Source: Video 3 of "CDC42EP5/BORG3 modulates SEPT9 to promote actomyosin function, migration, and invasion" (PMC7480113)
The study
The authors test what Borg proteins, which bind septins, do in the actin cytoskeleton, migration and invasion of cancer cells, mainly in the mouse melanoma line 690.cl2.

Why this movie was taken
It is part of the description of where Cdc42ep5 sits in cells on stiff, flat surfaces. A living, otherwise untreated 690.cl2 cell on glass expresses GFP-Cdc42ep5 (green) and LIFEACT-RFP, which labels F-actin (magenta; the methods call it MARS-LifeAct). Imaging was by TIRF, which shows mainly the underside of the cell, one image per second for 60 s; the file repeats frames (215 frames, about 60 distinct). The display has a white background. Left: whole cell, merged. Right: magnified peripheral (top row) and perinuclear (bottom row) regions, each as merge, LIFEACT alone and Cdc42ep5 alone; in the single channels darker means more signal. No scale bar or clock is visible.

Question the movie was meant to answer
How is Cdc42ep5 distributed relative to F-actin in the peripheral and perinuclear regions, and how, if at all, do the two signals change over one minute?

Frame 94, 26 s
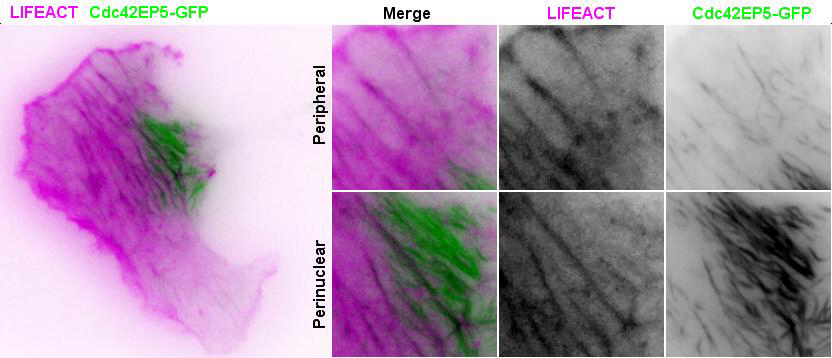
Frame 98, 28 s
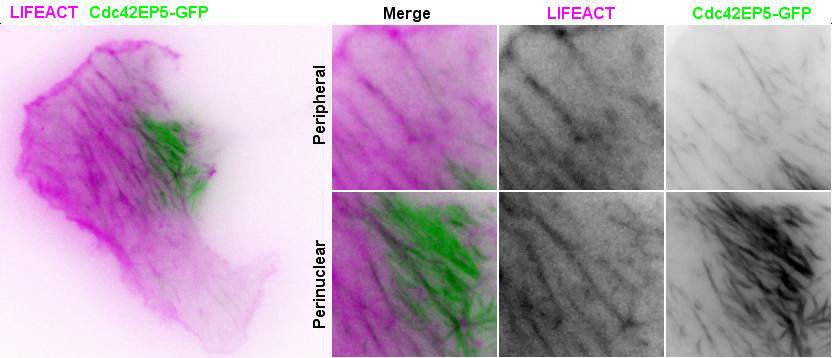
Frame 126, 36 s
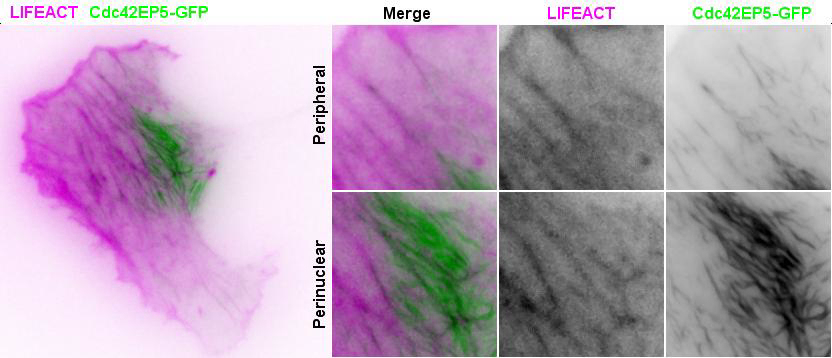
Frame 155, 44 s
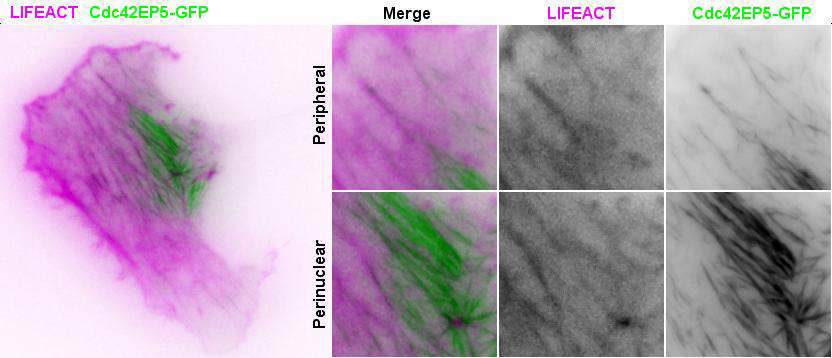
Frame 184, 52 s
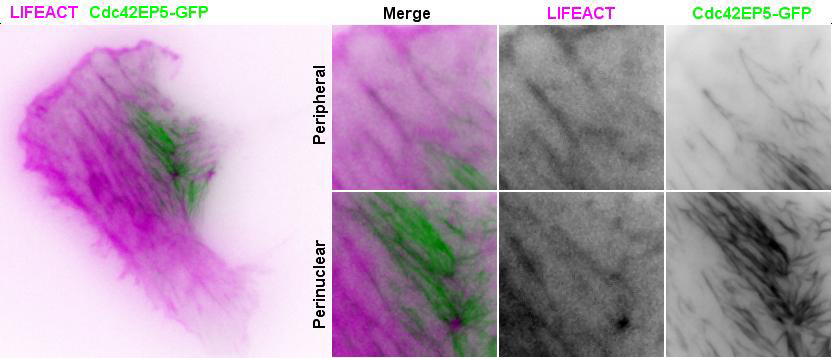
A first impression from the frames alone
Cdc42ep5 filaments reorganise into an aster centred on a condensing actin focus. Seen: a branched Cdc42ep5 cluster is present at the junction by about 24-26 s. LIFEACT condenses there to a compact spot by 43-44 s, and the filaments become a star converging on it. The star stays centred while the focus dims (about 47-49 s) and re-brightens (51-53 s), and it is sharper still at 60 s. Known: septins bind Borgs and actin, and septin filaments are generally non-polar, so an aster is not expected from polarity sorting alone. Inference: filament ends may be captured and pulled in by a contractile or adhesive actin node, with Cdc42ep5 as a possible linker. The background does not predict an aster.

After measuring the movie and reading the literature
Borg protein filaments fan around an actin spot
In the one living melanoma cell filmed, filaments of the septin-binding protein Cdc42ep5 form a star around a small patch of actin over about a minute; the star grows out of a junction seen earlier, and nothing measured shows that the patch pulls the filaments in.

In the one living melanoma cell filmed, the Cdc42ep5 network near the nucleus contains one star-shaped array, and its centre is an actin-rich spot. Recurrence is untested: neither other movie opened can show it. Cause is untested too, because myosin, septin and adhesions were not imaged here and nothing was perturbed.

I tracked the LIFEACT spot through all 60 distinct images and asked whether green filaments point at it. The alignment score is 0.33-0.60, against 0.00 +/- 0.09 at other places in the same images; a synthetic star gives 0.80 and parallel bundles 0.01. From about 31 s, a blind search for the best star centre also lands beside the actin spot. Noise or chance crossing is therefore unlikely.

The history differs from the first reader's account. The tracked node appears near the inset edge at the start, though its identity is less certain that early, and slides inward with the Cdc42ep5 network before both slow. Alignment is high before the actin condenses and rises only slightly at the end; arm number peaks in mid-movie. What visibly changes is one side, where a bent or looped arm gives way to a fan of straight arms between about 36 and 44 s. The focus brightens and compacts at 40-46 s, dips, and brightens again at 51-53 s, as reported, but later spreads. A sudden lightening at frame 98 is a display step, not a gap.

Does the focus pull filaments in? Support is weak. In the node's frame there is an inward tendency at 10-29 s, during the general sweep, an outward one at 30-39 s, and none (0.006 +/- 0.07 pixels per image) in the last third, when the star is clearest; the method recovers an imposed 3% contraction. Focus brightness and star order do not fluctuate together. Cdc42ep5 is lower in the actin core at about 41-53 s but not at the end. Captured filament ends remain a possibility.

The simplest account is a moving actin-bundle vertex whose aligned Cdc42ep5 filaments stay radial while actin condenses. Against direct copying, actin arms are faint late; this was not noise-matched.

The source text describes dynamic filaments aligned with actin and, in the passages read, no star. One fixed cell in Fig. 6B has an actin vertex with a Cdc42ep5 bundle leading to it, and a fibroblast in Fig. S3C has actin nodes. The nearest opened papers show live Cdc42ep1 filaments, arcs and rings in frog cells and actin stars in HeLa cells. What remains new is a single live Borg-filament star.

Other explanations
1. Actin focus contracts and reels filaments in (first reader), about 15%. For: in the node's frame the fan moves inward -0.41 +/- 0.24 (images 10-19) and -0.41 +/- 0.17 (20-29) px/image, while the whole network is being swept. Against: whole-annulus radial flow is +0.16 +/- 0.07 (outward) at images 30-39, then 0.006 +/- 0.06 and 0.006 +/- 0.07 to the end, when focus and star are clearest; a synthetic 3% contraction was recovered as -0.44 (true -0.47). Slow pulling below about 0.1 px/image, or tension without movement, is not excluded.
2. Ventral adhesion or podosome-like core anchoring filament ends, about 12%. For: compact spot with low Cdc42ep5 core at about 41-53 s, as at pPaxillin adhesions in Fig. 3D. Against: it travels with the network early, core depletion is lost at the end, and no adhesion marker is present.
3. Membrane fold or change in TIRF height bringing separate filaments into the field, about 10%. For: LIFEACT brightens in the lower inset late, site near a concave edge, GFP intensity changes. Against: individual arms persist and converge on one tracked point. No axial data, so not excluded.
4. Chance crossing, drift, splice or display artefact, under 3%: control centres, frame correlations and zero drift argue against.

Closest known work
Nearest opened: PMC10009165 (passages): live Cdc42ep1-GFP in frog neural crest forms filaments, arcs and occasionally rings, similar to septins, which co-align with stress fibres. Differs: another Borg protein and cell; no actin-centred star in the passages read.
PMC5316839 (opened, passages): actin vortices, stars and asters in HeLa cortex, driven mainly by Arp2/3 and not myosin. Same: star with centre and bundled arms. Differs: arms are actin, no Borg or septin.
PMC7480113 (source, opened): same cell line and protein; reports alignment with F-actin, no star.
PMC11952830 (not opened, abstract opening): Cdc42EP3 binds septins and actin directly in vitro.
PMC5331892 (not opened, abstract opening): Cdc42EP3 in cancer-associated fibroblasts.
Left as new: one live example of Borg filaments arranged radially around an actin spot. Nine searches of titles and abstracts found no such case; full texts and figures were not searched.

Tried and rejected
Splice at frame 98: rejected as a time gap, it is a brightness step. Stage drift: zero. First flow estimate, in the laboratory frame, confounded sweep with pulling; repeated in the node's frame, where the first 10 images (-1.76 +/- 0.27) are unusable because the node is at the inset edge. A second actin-star pair higher in the inset (frames 193-215) is hinted at by eye, but the strongest secondary actin spot jumps between positions, so it is not counted. Arm count is weak: the gain is small and does not persist. Core depletion was first read as lasting to the end; the disc measure does not support that. No scale bar, so speeds stay in inset pixels. One cell, 60 s, compressed contrast-adjusted file.

